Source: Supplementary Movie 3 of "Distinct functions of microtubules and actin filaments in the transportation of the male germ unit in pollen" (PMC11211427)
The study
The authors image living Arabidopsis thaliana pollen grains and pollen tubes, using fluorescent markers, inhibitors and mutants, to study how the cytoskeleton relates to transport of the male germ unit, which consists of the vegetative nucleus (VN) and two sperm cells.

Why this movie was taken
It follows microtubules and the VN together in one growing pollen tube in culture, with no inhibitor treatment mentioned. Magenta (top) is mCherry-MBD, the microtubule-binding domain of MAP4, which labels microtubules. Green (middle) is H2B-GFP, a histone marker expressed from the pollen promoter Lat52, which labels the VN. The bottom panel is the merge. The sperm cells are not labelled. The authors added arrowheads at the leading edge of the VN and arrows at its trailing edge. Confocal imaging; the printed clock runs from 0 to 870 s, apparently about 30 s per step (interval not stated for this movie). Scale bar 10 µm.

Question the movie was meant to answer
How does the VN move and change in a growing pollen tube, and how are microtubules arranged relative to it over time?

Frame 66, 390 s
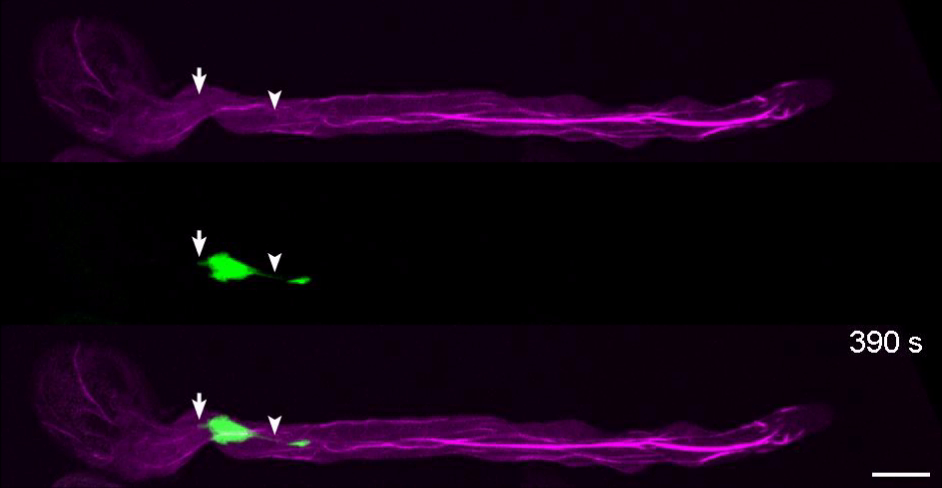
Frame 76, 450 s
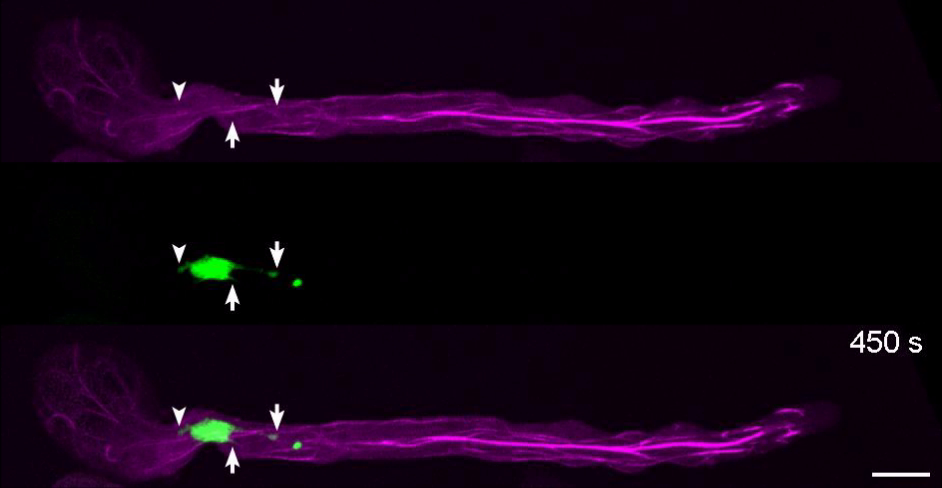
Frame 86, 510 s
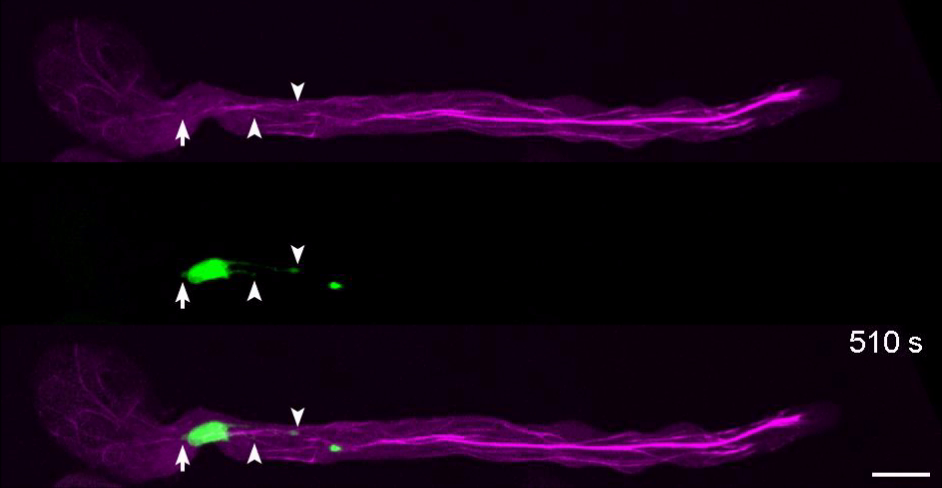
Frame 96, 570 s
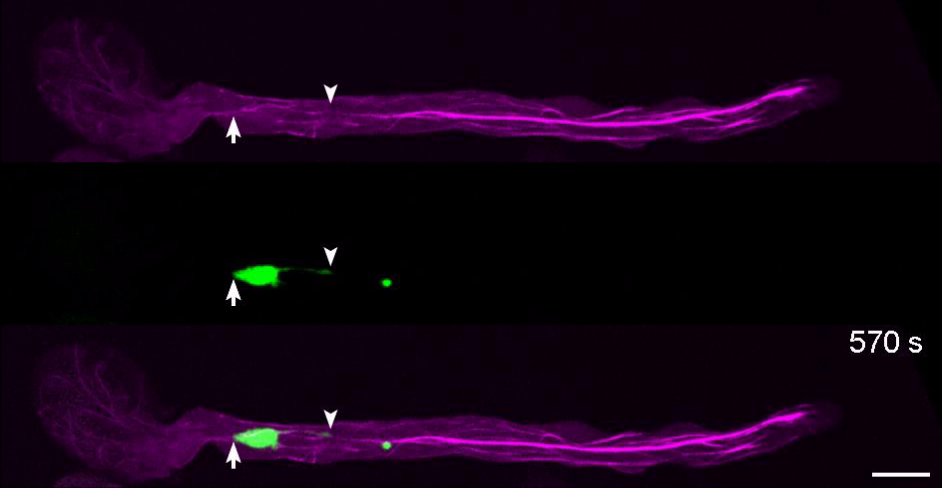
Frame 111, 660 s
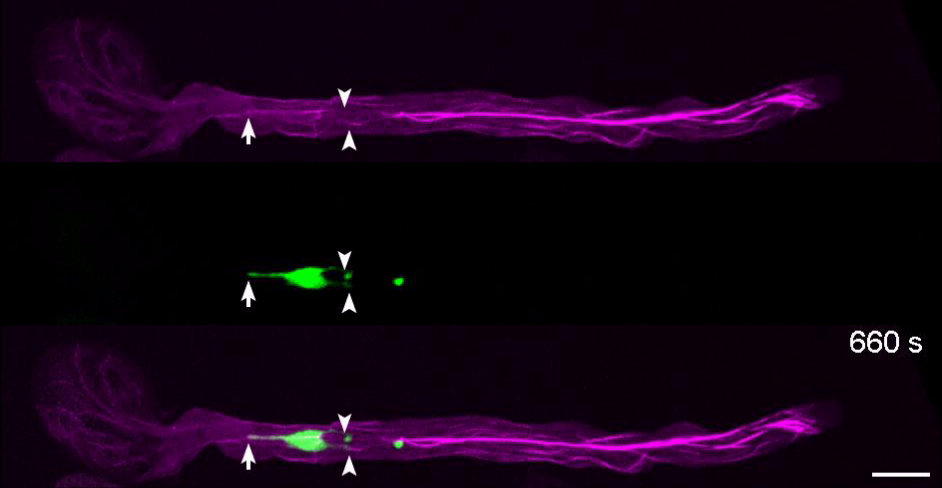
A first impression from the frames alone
The VN swaps its leading end twice within about a minute and is stretched both ways between. Seen: at 450–480 s the body moves grainward, led by a new beaded grain-side tail, while the small bead on the tube-side thread moves tipward by 480 s. By 510 s the grain-side tail shortens and the tube-side prongs lead, and the body then runs tipward. Inference: force acts at separate sites on both ends, and direction is set by which side holds or releases, rather than by uniform streaming or by a change in visible microtubule alignment, which stays lengthwise throughout. A mixed-polarity array with opposing motors, or a pull through the sperm tether, would fit.

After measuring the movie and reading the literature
Pollen nucleus stretched both ways as it reverses
In one growing pollen tube, the large nucleus slid back toward the grain while a bead on a thread at its front moved the other way, and the whole nucleus then turned and advanced, but most other turns counted did not begin this way.

The tests that would settle the mechanism (flow particles, sperm and actin markers, microtubule polarity, cutting the tail) cannot be run on these files. The one general test that could be run, whether the front moves before the body turns, came out mostly against.

What is seen is one event in one tube. The vegetative nucleus (VN), the large soft nucleus that travels with the sperm cells, slid 3.5 µm toward the grain between 420 and 480 s while its grain-side point extended. From 450 to 480 s a small bead on its tube-side thread went 2.8 µm the other way. By 510 s the grain-side point had pulled in and the body then ran tipward. The grain stayed registered to under a pixel, and the nearby microtubule pattern shifted by 0-3 px per step. The opposite motion is therefore real, though it rests on four independent images.

The first reader overstated it in two ways. The body had been creeping grainward since about 180 s, so this is one retreat that quickened and turned, not two swaps. And the larger far bead has no detectable thread at 510-540 s, so its fast run does not show a pull on the body.

Does the front start the turn? Here it did, 1 of 1. In three other movies it did in 4 of 31 turns, none of them in the untreated one, which had a single turn. In this tube the front also moved tipward in two of four earlier backward steps without a turn. I therefore make no general claim about how direction is switched.

On cause, unequal force along the VN is inferred from the opposite motion. The source is untested. VNs also grow beads and prongs in grains where no microtubules are visible, during drug washout and under oryzalin, so visible microtubules are not needed for that shape change. Streaming, motors and sperm drag all remain open. The simplest lane picture fits poorly because the far bead runs mid-tube in projection.

The source paper already reports the reversal: the text describes backward movement and Fig. 3e shows this tube with a backward arrow at 480 s. It also suggests that sperm cells out of step deform the VN. A tug-of-war is published for sperm cells, and VN stretching has been linked to force through WIT proteins. What remains is a small measured detail: the two ends moving apart during one known reversal.

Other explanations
1. Opposed streaming lanes (reverse fountain), 0.45. For: flow-linked VN motion; lanes described by the authors. Against: the far bead runs tipward mid-width in projection (y 119-120, tube edges 95-98 and 134-138), where the simple pattern predicts grainward flow. Depth unknown, so not excluded.

2. Opposing motors on microtubules and/or actin, 0.25 (microtubule-only form 0.15). For: VN leading edges sit on microtubules 89% of the time (authors). Against: beads and prongs form without visible microtubules; polarity not imaged.

3. Grain-side pull by the unlabelled sperm cells, 0.2. For: the authors suggest mismatched sperm cells drag and deform the VN. Against: sperm not visible, so the attachment cannot be placed.

4. Elastic recoil in the neck, 0.1. Against: the bead moves away from the body from 450 to 480 s.

5. Artefact, 0.03. Against: sub-pixel registration and opposite motion in the same images.

Rivals 1-4 can combine.

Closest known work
PMC11211427 (source, opened) is nearest: same reversal, same tube, same swapped leading-edge marks. Left as new: only the measured opposite motion of body and threaded bead in one event.

PMC7921805 (opened): sperm cells run forward and back with pauses, modelled as a tug-of-war of KCH kinesins. Same idea as the reader's; different cargo.

PMC7529407 (opened): wild-type VN thin and highly stretched, less so in wit12, attributed to reduced force. No reversal analysed in the passages read.

PMC8062503 and PMC4765795 (search openings only, not opened): VN transport and WIT/SUN; comparison limited to those openings.

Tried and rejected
- Front-leads-the-turn as a rule: came out against. At a 0.5 µm threshold, 1/1 turns here, 0/1 Movie 8, 3/14 Movie 4, 1/16 Movie 5; at 1 µm, 1/1, 0/1, 0/8, 1/12. Grain-end lead before forward-to-back turns: 0/1, 0/1, 0/11, 3/17. In Movie 4 tube-end leads fall only on last backward steps (3/14 against 0/23), but not in Movie 5 (1/16 against 1/12) or here (1/1 against 2/4). Frame steps of about 20-40 s could hide shorter leads.
- Main-object-only end tracking missed the known 450-480 s event; replaced by one with satellites that recovers it (frame 81).
- Far bead as proof of a pull: no thread detectable at 510-540 s.
- Tube growth nearly stopped around 420-660 s (143.6 to 144.3 µm), but tip and VN steps do not correlate in any of four movies (rho -0.18 to 0.23, none p<0.05); no link claimed.

